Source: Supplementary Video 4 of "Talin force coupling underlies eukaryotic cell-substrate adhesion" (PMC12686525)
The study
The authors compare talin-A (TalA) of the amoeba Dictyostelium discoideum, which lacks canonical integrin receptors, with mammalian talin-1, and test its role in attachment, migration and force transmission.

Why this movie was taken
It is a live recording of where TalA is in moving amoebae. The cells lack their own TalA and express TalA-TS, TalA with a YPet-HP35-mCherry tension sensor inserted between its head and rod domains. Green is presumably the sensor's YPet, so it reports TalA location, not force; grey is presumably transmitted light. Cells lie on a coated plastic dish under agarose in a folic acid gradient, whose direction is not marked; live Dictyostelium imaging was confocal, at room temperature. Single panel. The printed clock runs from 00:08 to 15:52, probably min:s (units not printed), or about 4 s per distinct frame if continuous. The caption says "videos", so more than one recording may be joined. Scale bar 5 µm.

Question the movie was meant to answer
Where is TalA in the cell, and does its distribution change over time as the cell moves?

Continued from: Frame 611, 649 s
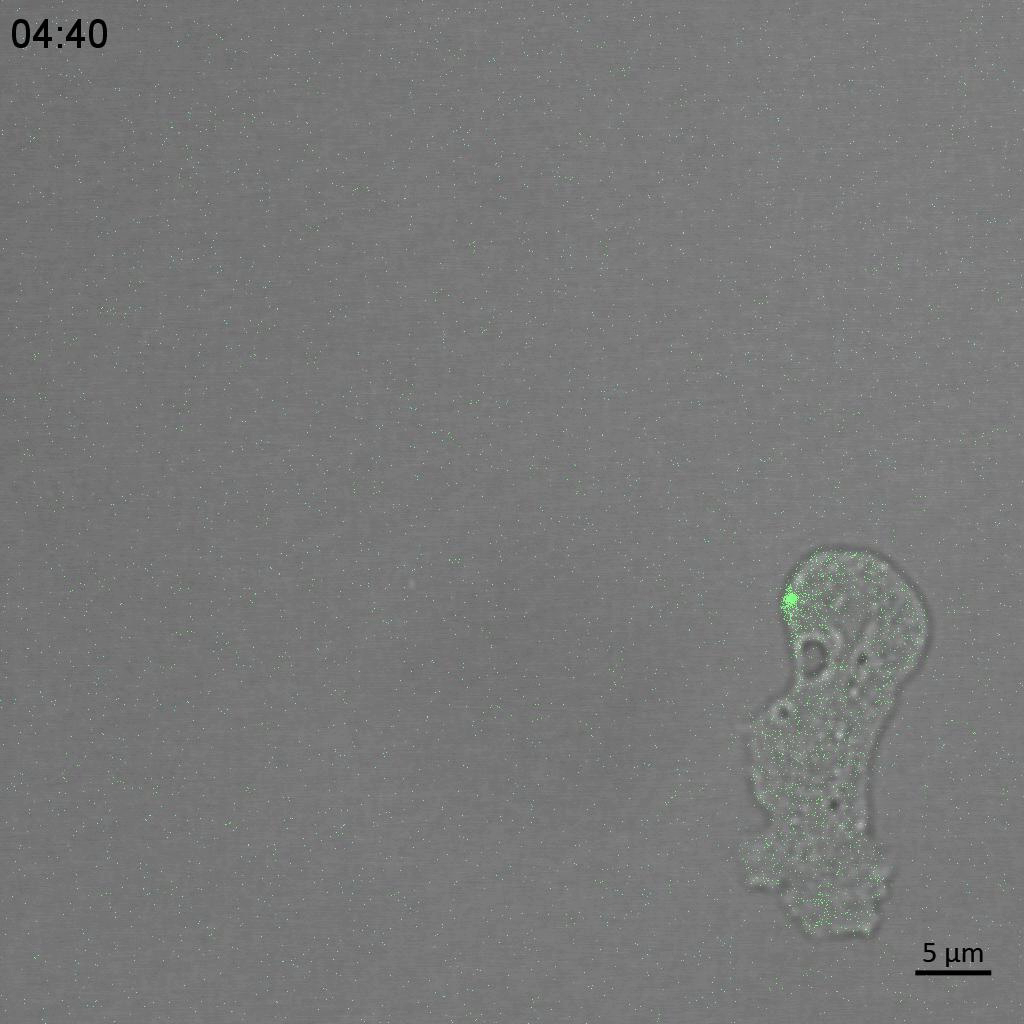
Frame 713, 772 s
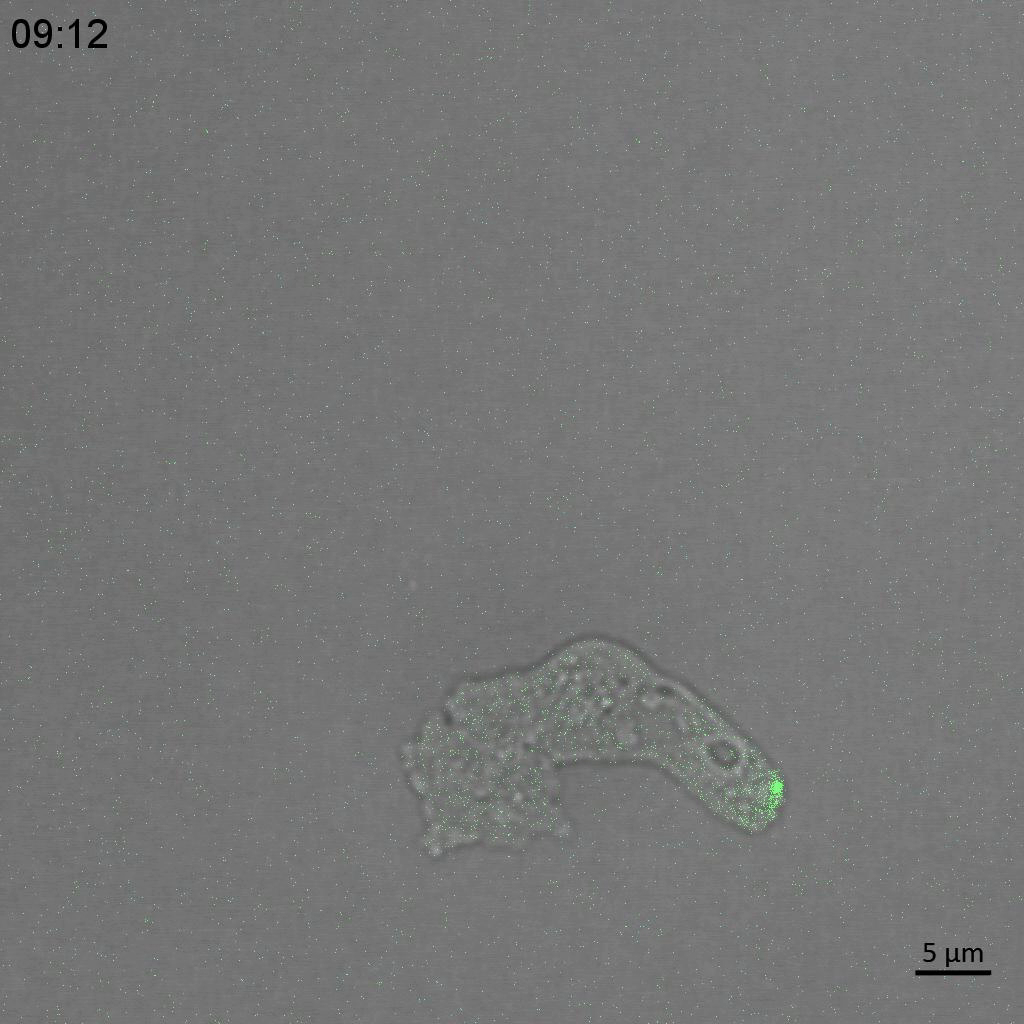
The TalA punctum now does what the adhesion reading predicts: it stops while the cell moves on. From 07:28 to 08:40 it stays within about 1 µm, and between 07:44 and 08:32 it shifts by only about 0.3 µm, although the front advances roughly 10 µm and the unlabelled rear lobe starts to shrink. By 09:12 that lobe has retracted to it and it has moved about 2.5 µm. TalA may therefore link the cortex transiently to the substrate before slipping or being rebuilt. However, a momentarily still stretch of flank cortex could do the same without attachment.

The cell turns twice more by switching protrusions, probably through shifting actin assembly. Each time the old tail is drawn in: TalA reaches the tapered tip by 06:56, sits on the flank of a new rear lobe by 07:44, and is back at the end by 09:12. Its spread follows the same cycle. TalA caps the tapered tip, contracts to a punctum about half as large during the stop, and spreads along the tail cortex again at the end. A rigid carried aggregate would not do this, so TalA probably gathers on, or is compressed with, the rear cortex.

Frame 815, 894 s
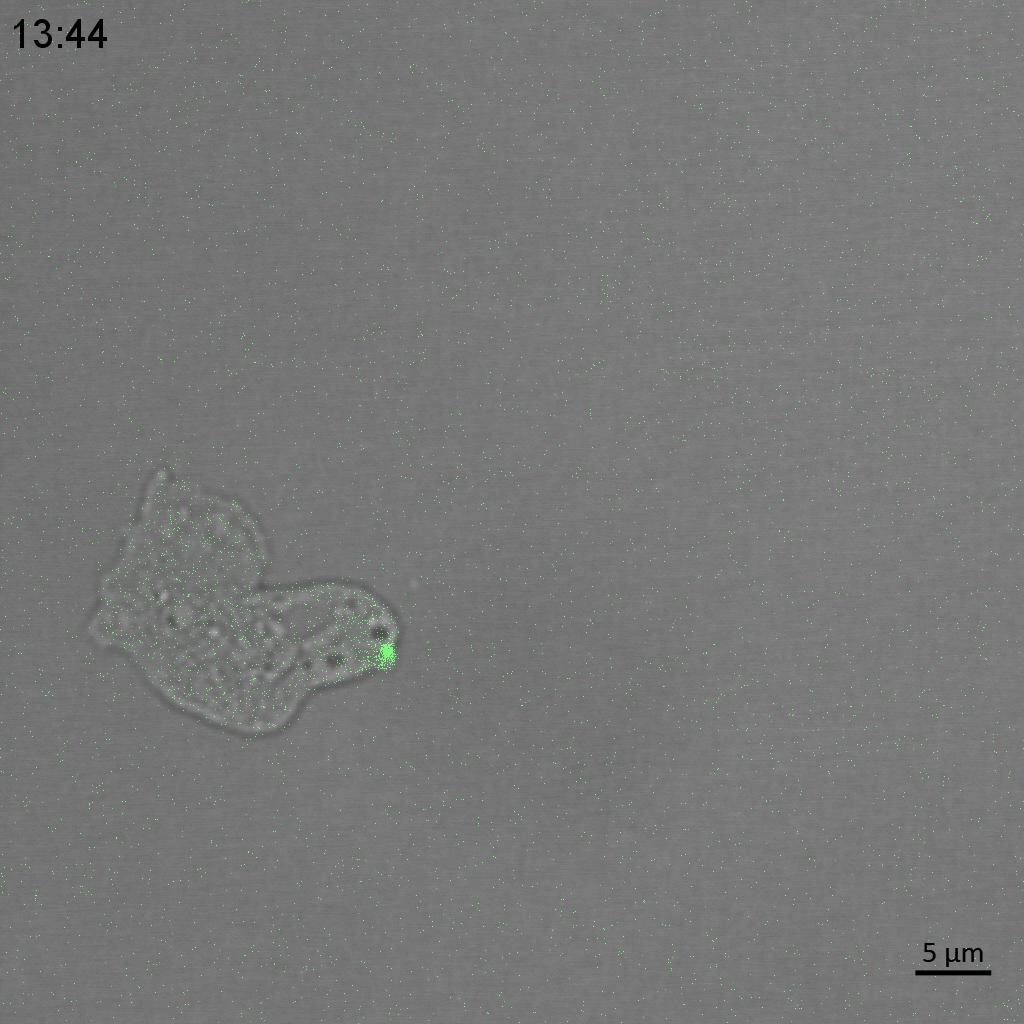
The amoeba steers by switching protrusions again, and this time the TalA punctum never stops, so the pause I noted before 09:12 is not a regular part of the cycle. It travels about 30 µm at roughly 4–10 µm/min. It is fastest around 10:10, when the tail is drawn to its sharpest point at the patch and TalA caps the tip. It is slowest, about 4 µm/min, between 11:04 and 12:08, when TalA is a compact punctum on the flank of a rounding lobe. A pointed tail therefore looks like strong contraction at the TalA site rather than a firm hold on the substrate, although slipping adhesion is not excluded.

The front forks by 10:40. By 11:28 one branch leads and the other has become a smooth bulge, leaving TalA on its flank. The leading branch then splits, and its losing half thins into a horn at 11:52 that is withdrawn by 12:40. Another fork at 12:56 resolves by 13:44, with TalA still at the tail. At 12:56 TalA also lines the tail cortex around the punctum, again supporting rear recruitment.

The largest vacuole, lying just inside the TalA-marked cortex at 12:48, is gone 8 s later, as expected for contractile-vacuole discharge. The punctum persists through this, so it is not tied to vacuole filling.

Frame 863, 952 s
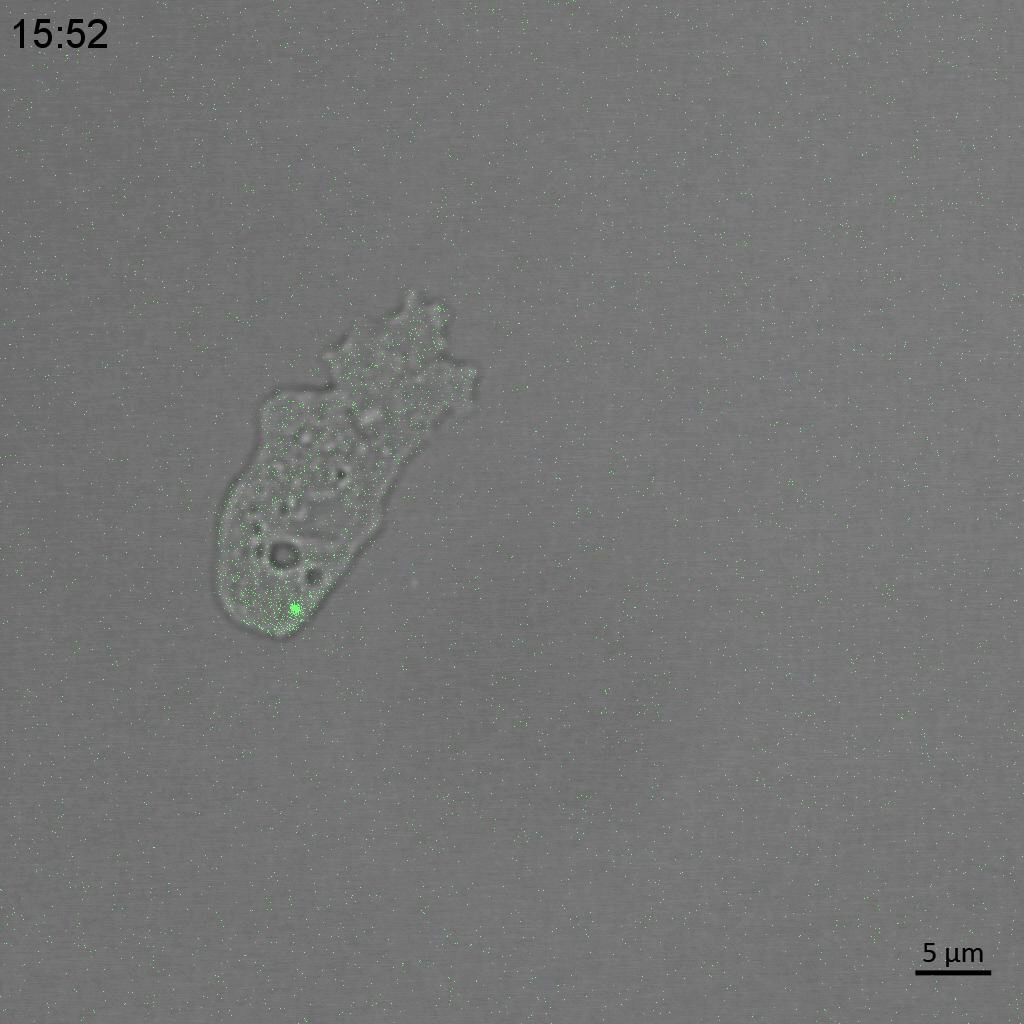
The amoeba turns by roughly a right angle, and TalA nearly stops again during the switch. A lobe beside the tail takes over as the ragged front by 14:48, probably as actin assembly shifts to it, while the old front thins into a horn and becomes a shoulder by 15:52. The old tail stub is drawn in, leaving TalA on the flank of a new rear lobe.

The punctum moves at about 4–6 µm/min until 14:48, then at only 1–2 µm/min, while the front gains roughly 9 µm and the rear margin draws in towards it. This near-repeat suggests stalling can accompany a tail switch. As in the earlier slow phases TalA is compact, here only about 1 µm across, and it now lies about half a micrometre further inside the margin than before. Slipping adhesion on the underside would fit, as would a slow stretch of flank cortex or a cluster loosened from the edge.

A large vacuole present at 14:48 is gone 8 s later and has refilled by 15:52, resembling contractile-vacuole cycling.

In both cells, TalA stays at or near the rear and lags behind turns, without a comparable patch at the front. Whether it bears force remains untested here.

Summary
Dictyostelium crawls by pushing out protrusions, which in other work are built by actin assembly, and drawing in its rear, probably through myosin II contraction. TalA can link cortical actin to the membrane, and perhaps to the substrate. In both cells TalA-TS gathered mainly in one patch, about 1–3 µm long, at or near the rear.

Cell 1 crawled away from its patch by 04:40, made a U-turn by 09:12, and switched to a side protrusion by 10:40. Its tail drew to a point at the patch around 12:16–12:56 and again at 14:48, rounding afterwards.

Cell 2 repeated this pattern. Its fronts forked or were replaced several times, and TalA often sat on the flank of a new rear lobe before that lobe retracted to it. At a narrow tail tip the patch spread into a cap and moved at about 7–11 µm/min. On a flank it shrank to a punctum and slowed to 4 µm/min or less, stopping almost completely at 07:44–08:32.

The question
TalA is concentrated in a patch at or near the rear cortex, with weaker signal in the surrounding tail and no comparable patch in any visible front. The movie answers this clearly for two cells (cell 1 at 00:08 and 13:44; cell 2 at 09:12 and 15:52), although cell 1's front was partly out of view later.

The distribution does change over time, within the rear: the patch persists but shifts between tail tip and flank during turns. In cell 2 its area roughly doubles at the tip and halves on the flank; cell 1 shows a weaker version. The movie answers only partly whether the patch is an adhesion. The stops fit transient attachment, but substrate contact, turnover and force are not shown.

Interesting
1. The TalA patch outlasts every front switch, reaches the new tail late, and is larger when it moves faster. In other work TalA prefers actin filaments stretched by myosin II (PMC6449030), so the cap may mark the most strongly contracting cortex; a narrow tail simply gathering the signal is an alternative. The cycle is well supported in cell 2; its cause is not. Photobleaching the patch would test exchange, and imaging it with myosin II would test whether contraction leads.

2. The patch slows to about 2 µm/min or less at least four times in cell 2 (01:44–02:24, 04:24–05:00, 07:28–08:40, 14:48–15:52), each after a tail switch and while the cell moves on. This could be slipping adhesion or a slow stretch of cortex. The slowing is well supported; attachment is a guess. TIRF or interference reflection imaging with traction measurement would separate them.

3. A large vacuole in cell 2 repeatedly collapses, often within 8 s, and refills over the next minute or two. It is probably a contractile vacuole, which in other work lies at the rear of migrating cells (PMC9344532). The patch was moving at anything from 0.5 to 13 µm/min at these collapses, so no link to retraction is evident. A vacuole marker such as dajumin, with osmotic shifts, would test its identity.

